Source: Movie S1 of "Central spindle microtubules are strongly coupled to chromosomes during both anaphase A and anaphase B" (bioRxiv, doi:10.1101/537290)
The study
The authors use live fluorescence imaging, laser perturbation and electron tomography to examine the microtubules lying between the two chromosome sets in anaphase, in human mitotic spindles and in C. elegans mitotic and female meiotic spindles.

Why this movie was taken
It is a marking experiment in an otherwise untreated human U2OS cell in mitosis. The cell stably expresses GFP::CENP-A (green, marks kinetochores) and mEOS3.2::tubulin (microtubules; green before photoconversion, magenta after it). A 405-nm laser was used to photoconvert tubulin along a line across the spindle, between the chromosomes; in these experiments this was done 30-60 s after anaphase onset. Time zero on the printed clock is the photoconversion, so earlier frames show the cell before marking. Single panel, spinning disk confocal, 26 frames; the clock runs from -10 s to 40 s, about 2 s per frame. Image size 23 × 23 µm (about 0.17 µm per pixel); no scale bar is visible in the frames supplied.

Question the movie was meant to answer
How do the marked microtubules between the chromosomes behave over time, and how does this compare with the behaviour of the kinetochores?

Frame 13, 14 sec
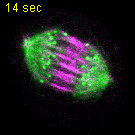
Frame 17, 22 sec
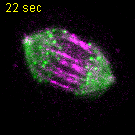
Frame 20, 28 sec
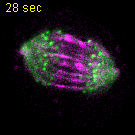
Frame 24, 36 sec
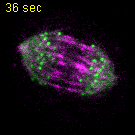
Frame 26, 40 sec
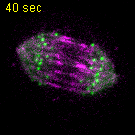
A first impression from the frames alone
Marked midzone microtubules approach the poles instead of being carried only by pole separation. Seen: from 22 to 40 s the central halves part by about 1.5 µm (2.3 to 3.8 µm). The polar edges part by only some 0.3-0.8 µm, depending on how the diffuse edges are read, so the distance from mark to pole shrinks. Established: a rigid microtubule anchored at a pole cannot bring its mark closer to that pole unless its minus end depolymerises. Inference: these microtubules either have free minus ends short of the pole and slide through the half-spindle with the chromosomes, or they flux poleward. Midzone sliding would then accompany anaphase A as well as anaphase B.

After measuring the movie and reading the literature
Marked middle spindle fibres approach both poles
In one dividing human cell, marked fibres between the separating chromosomes slide apart faster than the spindle poles do, so they get closer to the poles along with the chromosomes; the source paper already measures and explains this in the same cell.

What could not be tested comes first: there is one cell, one plane, no centrosome label and no second mark, so pole position is read from the outline tip, and minus ends and flux are invisible.

Within those limits the first reader's observation holds in 1 of 1 cell. Between 22 and 40 s the marks separate from 2.34 to 4.36 µm while the poles separate from 17.45 to 17.90 µm, so mark-to-pole distance falls from 7.56 to 6.77 µm, in both half-spindles. All 5 of 5 lateral bands separate faster than the poles, though unevenly, at 4.2 to 8.6 µm/min. Kinetochores separate at 6.4 ± 0.7 µm/min, marks at 6.7 ± 0.3, poles at 1.5 ± 0.3.

Some results weaken the size of the effect. My late pole speed, 0.75 µm/min per side, is half the 1.5 printed on the paper's kymograph of this cell; over 0-30 s I measure 1.52. If late poles are under-read, the approach is nearer 1.9 than 2.6 µm/min. It is weak at 14-22 s, and at 22-30 s marks outrun kinetochores (5.9 v 3.5 µm/min), so their agreement is a window average.

The sign of the effect survives. Uniform tilt cannot raise the mark/pole ratio from 0.13 to 0.24, and hiding the whole approach would put the poles about 4.5 µm out of plane. Every outline threshold tried leaves poles far slower than marks. Synthetic marks carried with the poles are read correctly.

This is the source paper's central result. Figure 2C is this cell's kymograph, with microtubules and chromosomes 'both faster than poles'; the text gives 2.8, 2.7 and 1.5 µm/min, n=46, and chromosome-to-pole distances come from 3D tracking with centrin. Figure 4 repeats it in worm mitosis; Figure 6 shows marks moving with chromosomes in meiosis without a pole comparison.

The reader's interpretation is partly supported. That sliding accompanies anaphase A as well as B is the paper's title claim. Free ends short of the pole rest on the paper's HeLa tomograms, not on this movie. The alternative, poleward flux, is not discussed in the paper and cannot be settled here. Nearby human work already gives early-anaphase sliding of about 4.5 µm/min and metaphase flux of bridging microtubules, and sliding that tracks chromosome and centrosome separation.

Real, already reported and explained: a low score.

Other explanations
1. Pole-anchored microtubules fluxing with minus-end loss. For: bridging-microtubule flux is shown in human metaphase (PMC9364240). Against: no pole-to-midzone microtubule in the paper's tomograms. Movie cannot test it. About 14% as main cause.
2. Tilt or poles leaving the plane, so pole separation is under-read. For: my late pole rate is half the paper's label for this cell. Against: mark/pole ratio doubles under uniform tilt; hiding all of it needs about 26° and poles about 4.5 µm out of plane at 40 s, yet both tips remain visible; with the paper's own 1.5 per side the approach persists. The ratio test does not cover a bent spindle. About 4% as the whole effect; a partial contribution to its size is likely.
3. Bleaching of the green outline. For: green mean falls 53.6 -> 14.0. Against: threshold scales with frame brightness; survives thresholds 0.25-0.50. About 3% as the whole effect.
4. Uneven mark turnover rather than movement. For: the mark fades and red background rises, and band rates are uneven. Against: discrete streaks split and travel. About 4%.

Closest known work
Nearest: source preprint 10.1101/537290 (opened): same observation, same cell, same non-pole-anchored structure. Nothing new is left except that it does not discuss flux.
PMC8098747 (passages read): photoactivated midzone tubulin in human RPE-1; sliding correlates with chromosome and centrosome separation; control elongation 2.36 µm/min. Does not frame it as mark-to-pole approach in passages read.
PMC9364240 (passages read): early-anaphase sliding about 4.5 µm/min; citing Vukušić 2017, k-fibres and bridging fibres slide at similar rate in early anaphase; bridging flux in metaphase.
PMC9398449 (passages read): cites the published source paper (Mol Biol Cell 2019), metaphase only.
Vukušić 2017 Dev Cell: searched, not found, not opened.

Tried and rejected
First two-Gaussian fit with separate widths latched onto background before 12 s; replaced by shared width and sloped baseline. Combining several outline thresholds lost a pole tip in the last frames and gave false pole shortening; a single 0.35 threshold was used after checking each separately. Tilt, bleaching and peak merging tested and rejected as full explanations, though late pole under-reading remains possible. A real onset at 22 s is not claimed: the 12-16 s pole jump may be a tip coming into focus.

